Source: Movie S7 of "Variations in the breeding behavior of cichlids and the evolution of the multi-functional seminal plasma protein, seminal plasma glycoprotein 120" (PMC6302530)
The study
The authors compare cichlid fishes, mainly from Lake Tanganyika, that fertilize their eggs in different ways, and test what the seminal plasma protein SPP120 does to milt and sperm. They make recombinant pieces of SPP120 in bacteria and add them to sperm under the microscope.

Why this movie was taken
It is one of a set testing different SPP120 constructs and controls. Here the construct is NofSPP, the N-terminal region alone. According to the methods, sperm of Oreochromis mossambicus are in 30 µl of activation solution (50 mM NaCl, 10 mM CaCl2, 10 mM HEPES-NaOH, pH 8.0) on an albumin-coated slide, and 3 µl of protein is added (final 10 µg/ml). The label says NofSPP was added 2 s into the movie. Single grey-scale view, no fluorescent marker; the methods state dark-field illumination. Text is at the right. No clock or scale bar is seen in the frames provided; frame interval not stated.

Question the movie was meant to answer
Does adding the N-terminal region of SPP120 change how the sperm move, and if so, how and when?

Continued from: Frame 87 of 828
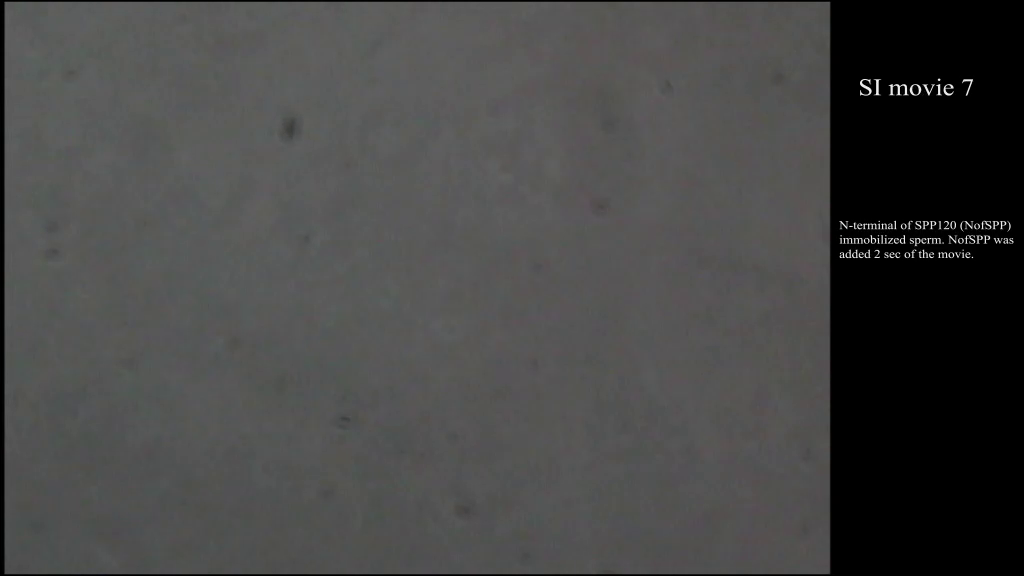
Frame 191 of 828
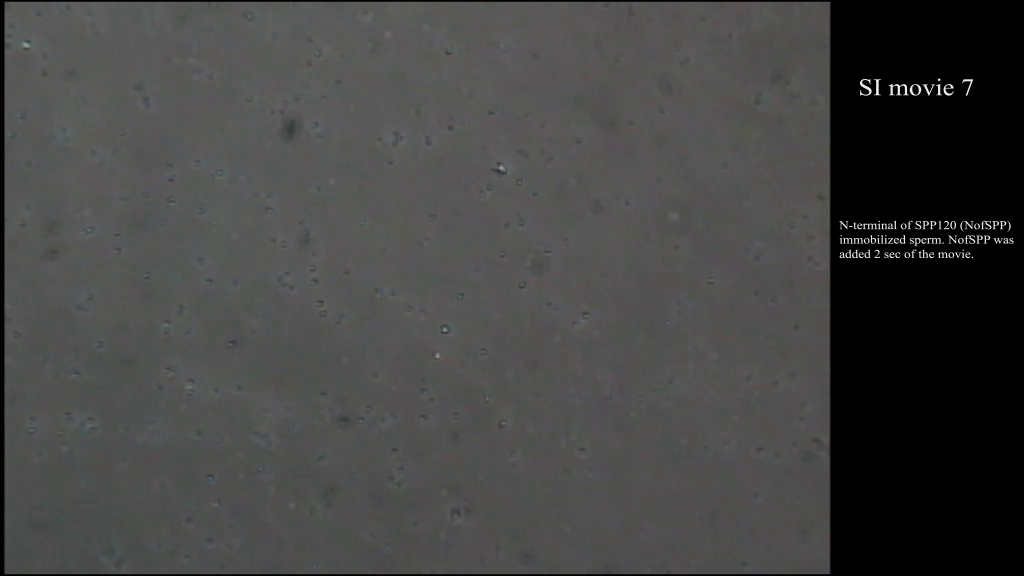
The sperm population is back in view as a mixture of still and moving cells, much as before the addition. Pale blurs from about frame 104 pass through focus near frame 133 and sharpen into numerous heads by frames 150 to 191. The returning arrangement has nothing in common with the one before the addition, so the disturbance displaced the cells as well as putting them out of focus.

Several heads, including a bright one, keep their positions and spacing to frame 191, while others appear, vanish or shift. Over frames 161 to 183 about a third of the clear heads hold their places, no more than at baseline, so this is not yet evidence that NofSPP has stopped cells. Soft focus could hide some still heads, and cells resting on the glass would look just as still. The still heads no longer share a drift, so bulk flow has eased.

Most heads remain separate, with a few pairs and loose groups, so no large-scale clumping is visible. If NofSPP is binding the sperm surface, its effect on movement does not yet show in head displacement.

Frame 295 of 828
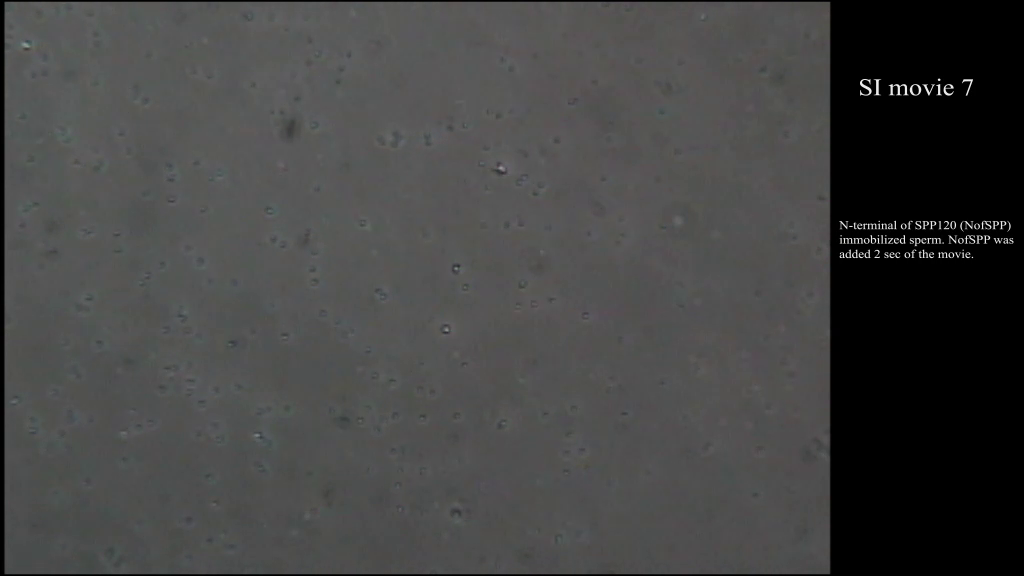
The sperm now behave as a mixed population: some stay put, while others are still changing position, so NofSPP has not visibly stopped every cell. Several heads, including the bright ones, hold the same places from frame 191 to 295. By frames 261 to 295 roughly half of the clear heads keep their places over short intervals, only a little more than the two-fifths at baseline. Around them other heads are replaced from view to view, even in the sharper views from frame 260 onward, and with no shared shift. That fits individual swimming better than bulk flow, although passive drift and movement in and out of focus could contribute.

The still cells occupy new places compared with the baseline, but some may be cells that were already not swimming and have simply resettled.

If NofSPP acts by binding the sperm surface, cells may be reached or affected at different times, giving gradual rather than simultaneous arrest; that is a guess. Small pairs and loose groups form and separate, but no growing clump appears. A rising share of fixed heads would support immobilization.

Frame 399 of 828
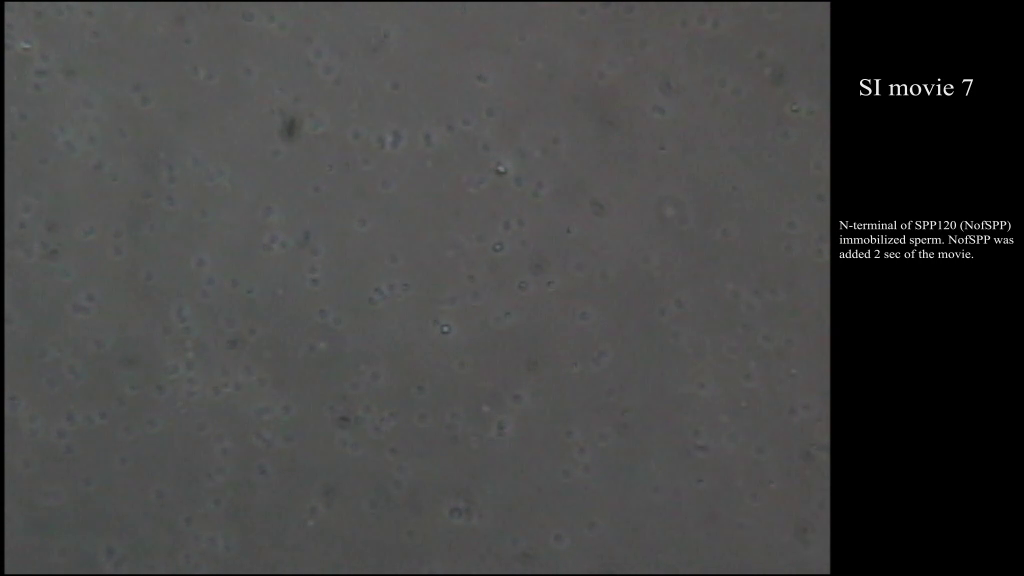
About half or a little more of the sperm now stay in place while the rest keep changing position, which is the pattern expected if NofSPP, or sticking to the glass, has stopped part of the population. Numerous small heads, not just the bright ones, occupy the same places at frames 295 and 399, including pairs that keep their spacing. Other heads still appear and vanish, so some cells probably still swim.

One larger bright body can be followed through most of the interval: it creeps along a smooth, shallow arc, covering only several head-widths, while a bright neighbour stays fixed. It could be a feebly beating or drifting sperm, or another particle, but it is not swimming vigorously.

Focus is almost lost around frames 339 to 343, and by about frame 355 the heads return as soft rings, many of them in the places they held before. Still cells therefore survive the focus change in position, but the softer rings prevent counting a rising fixed share. Pairs and loose groups persist without merging into larger clumps, so arrest without aggregation is plausible. Whether protein binding silences the flagellum is not shown.

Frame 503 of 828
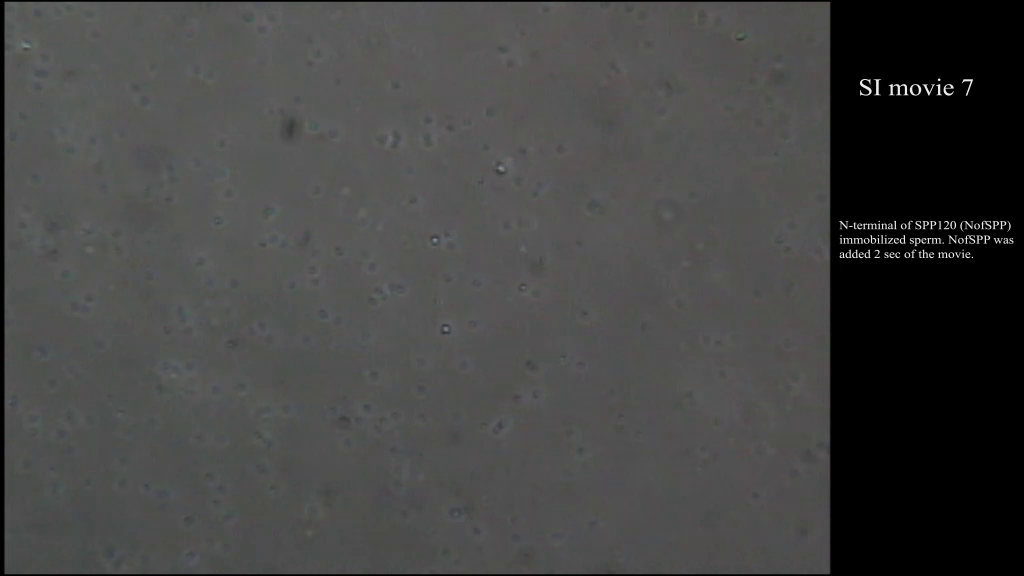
Much of the sperm population remains stopped, while a smaller, unsettled fraction still changes place. Focus softens around frames 416 to 434 and recovers by frame 468. Many heads, including several pairs and a loose group near the two fixed bright bodies, then reappear where they were at frame 399. Freely swimming cells would not keep those positions, so this supports persistent arrest or attachment to the glass. Other heads are lost or replaced, especially singly placed ones, so some sperm probably still swim or drift.

The creeping bright body, if followed correctly through the blur, moves several head-widths and slows between frames 451 and 503. Its fixed neighbours argue against a shared flow along the glass. It could be a weakening flagellar beat, but a particle drifting above the glass would also fit.

No clump grows. If NofSPP causes the arrest, it does so here without visible aggregation; whether it silences dynein or blocks calcium signalling remains unseen.

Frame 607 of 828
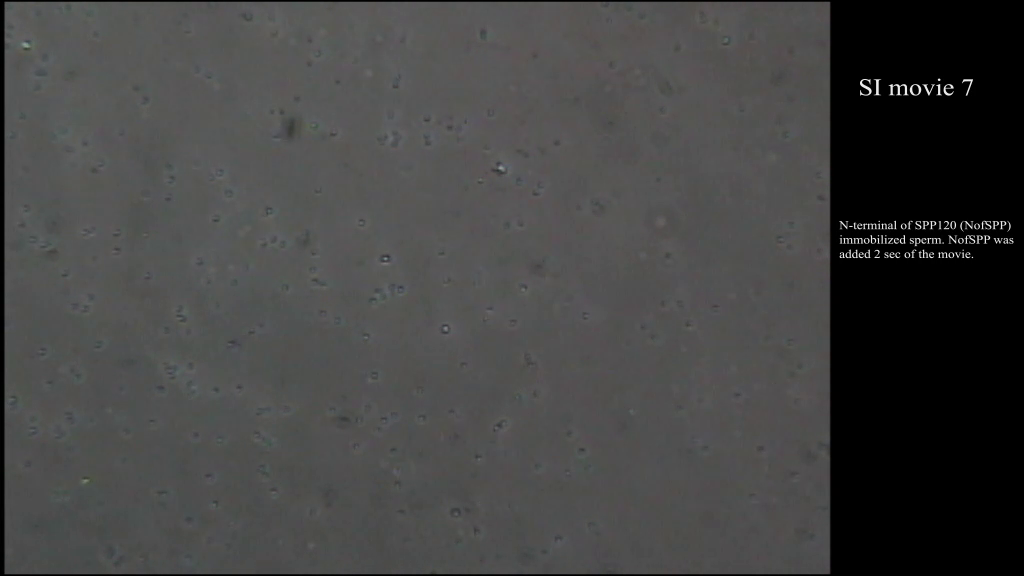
More of the sperm population becomes stationary in this interval, the clearest rise in still cells so far. The number of heads that hold their places climbs from about 200 near frame 503 to nearly 250 by frame 607, and the still share of clear heads from a little over half to about seven-tenths. Many heads, including pairs and the loose group near the two fixed bright bodies, lie where they were at frame 503, while further heads come into view and then stay. One small head does so by frame 555 in a sparse area. These could be swimmers that have stopped, but paralysed cells sinking onto the glass would look the same, and slightly sharper focus toward frame 607 may add a few. Other single heads are still replaced between views, so some cells probably still swim or drift.

The creeping bright body does not stop: it keeps moving at a fairly steady pace along a nearly straight path. This weakens my frame 503 suggestion of a failing flagellar beat and favours slow passive drift above the glass.

The heads remain dispersed, so if NofSPP stops sperm, it still does so without visible clumping. Its molecular target is not shown.

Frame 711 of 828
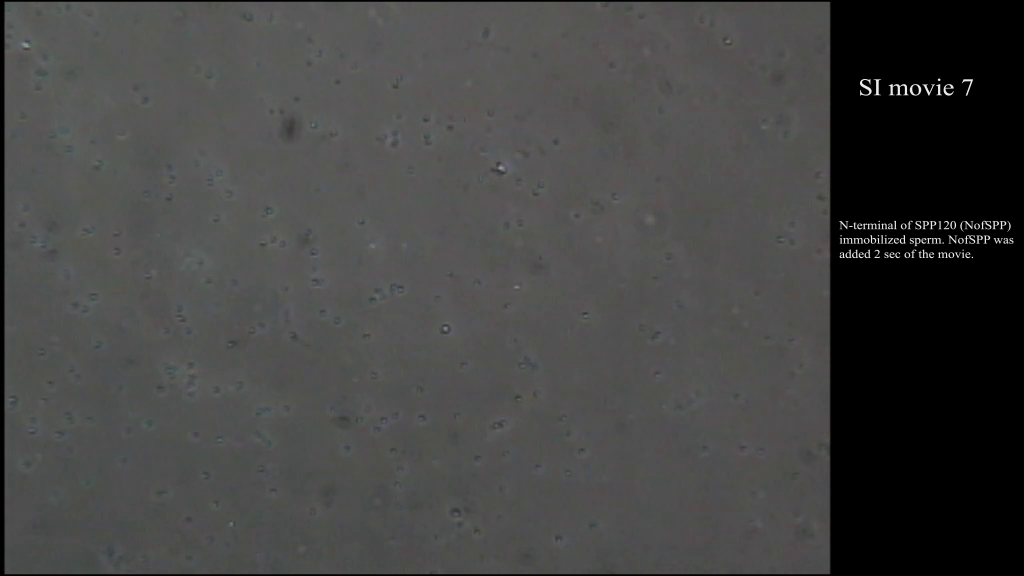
Most of the sperm population is now stationary, about three-quarters of the clear heads, but a minority still swims. Most heads, including many pairs and the loose group in mid-field, keep their places from frame 607 to 711. One head absent at frame 607 appears by frame 661, near a dark smudge, and is still there at frame 711. That is another late arrival like the one noted at frame 607, and fits either a swimmer stopping or a paralysed cell settling onto the glass.

Persistent movement is clearest near one fixed bright body, where a single head travels about six head-widths along its own path between frames 613 and 629 and comes up against a still head. They are side by side by frame 635. By frame 655 a free head has moved away again while the still one remains, so contact does not bind the two cells together.

The bright body beside the loose group is the creeping one: it turns back around frame 635 and fades to a pale blur by frame 711, as a particle drifting out of focus would. The two fixed bright bodies stay where they were.

An out-of-focus ring drifts slowly while focused heads stay still, suggesting weak flow or passive drift away from their plane. Arrest on the glass could therefore reflect adhesion as well as NofSPP. No clump grows.

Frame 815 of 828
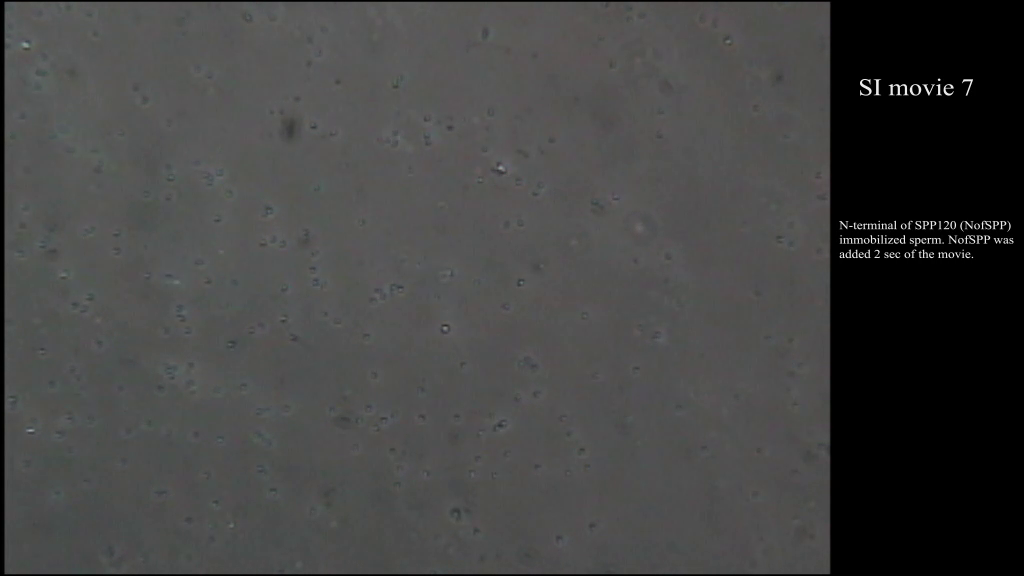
Most of the sperm population stays stationary almost to the end of the movie, while a minority remains free. Many heads, including the row of heads in mid-field and several pairs, keep their places from frame 711 to 815. One small head absent at frame 746 is present by frame 763 and then stays essentially in place. It again fits either a swimmer stopping or a passive cell settling on the glass. Other single heads are still replaced between views, so the arrest is incomplete.

The out-of-focus ring keeps its size and brightness and moves only about two head-widths, as a passively drifting particle would.

About three-quarters of the clear heads now hold their places, against roughly two-fifths before the addition, which supports reduced motility after NofSPP without growing clumps. The hidden interval prevents timing the first effect. In the buffer-control movie of this set almost no head holds its place to the end, so general sticking or exhaustion is a weaker explanation; but that sample began with almost no still cells, so it is not a perfect match. NofSPP may act at the sperm surface, but no binding or flagellar mechanism is visible.

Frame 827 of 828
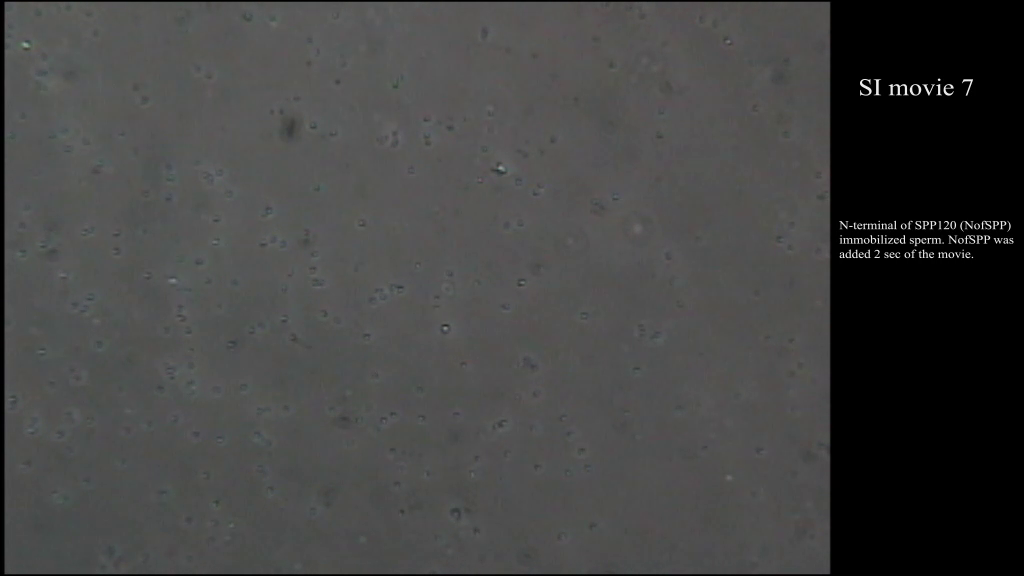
Most of the sperm stay stationary to the end of the movie, and the arrest remains incomplete. Over this short final interval the mid-field row, the pairs and most single heads keep their places. A few faint heads come and go between views, for example beside the loose group and next to one fixed pair, so a small fraction probably still swims or drifts through the focal plane. A bright body near one edge loses its glint by frame 823 but stays where it was as a dark pair of heads, so it has probably turned slightly or changed height and has not swum off.

No clump has formed, so the final state is dispersed, mostly stationary cells. Compared with the partly motile population before addition, this fits NofSPP reducing motility without aggregating sperm. A plausible but unseen route is binding at the sperm surface that disturbs the ion or calcium signals driving the flagellum. Because focus was lost during addition, the movie cannot say how quickly arrest began. Heads that hold their place may also be tethered cells whose flagella still beat, which this view cannot resolve.

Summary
Tilapia sperm swim when dynein motors bend the flagellum, using ATP; in this species, osmotic change and calcium help trigger the beat. At baseline (frames 1–23) the population is already mixed: more than half of the clear heads rearrange, while roughly two-fifths keep their spacing and share a slow drift. From about frame 24 to 100 the population is out of view while the light fluctuates, probably because of the pipette and disturbed drop; the buffer and full-length SPP120 movies show a similar disturbance. The specks that stay visible recur in those movies, so most are dirt in the optics. The label puts NofSPP addition at 2 s: near frames 50–60 at 25–30 frames per second, or at the start of the disturbance if the movie plays near 12. First contact is not visible.

Heads return as blurs from about frame 104 and sharpen by frames 150–191 in a new arrangement, with about the same still share as before. The still share is roughly half at frames 261–503, despite focus losses near frames 340 and 430, then rises to about seven-tenths by frame 607 and three-quarters by frames 661–803. Heads that hold their places increase from about 155 after the return to about 260 late on, while a minority still moves to the end. No growing clump forms.

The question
The movie answers partly. The share of heads that hold their places over 22 frames rises from about 44% before addition to 72–78% from frame 607 onward, with most of the rise after frame 503. This supports the authors' conclusion that NofSPP immobilizes sperm, but as a gradual and incomplete change in a sample that was already partly still, not a sudden stop. The early hidden interval and soft focus conceal any fast component, and slightly sharper late focus may add to the count. In the Tris-buffer movie 0–2% of heads hold their places from start to end, so addition alone does not still them; that sample also began with almost no still cells, and frame intervals are unknown, so it is not a perfect match. In the movie of SPP120 lacking the N-terminal region, which the authors label as aggregating sperm without inhibiting motility, more than half of the heads also hold their places. A still head can therefore be tethered and beating; flagella must be seen to prove arrest, and the mechanism is not shown.

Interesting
1. A minority keeps moving to the end; one head travels about six head-widths along its own path between frames 613 and 629. Sperm may differ in sensitivity, or mixing may be uneven. I am fairly sure that self-driven movement persists. Track single cells at several doses after thorough mixing.

2. Still heads accumulate mainly between frames 500 and 610. Swimmers may stop one by one, or paralysed cells may settle and stick. The rise is fairly clear; its cause is uncertain. Image flagella at high speed with focal stacks, then apply gentle flow to test adhesion.

3. Sperm remain dispersed while stationary, and at frames 631–655 a moving cell meets a still one, after which a free cell moves away and the still one remains. The N-terminal region might thus arrest movement without linking cells, whereas the authors label the version lacking it as aggregating sperm. I am fairly sure no large clump forms in this field, but low density or short exposure could explain that. Compare full-length SPP120 and its fragments at natural milt density on sperm from one male, scoring beating and clump size together, with labelled protein to show binding.

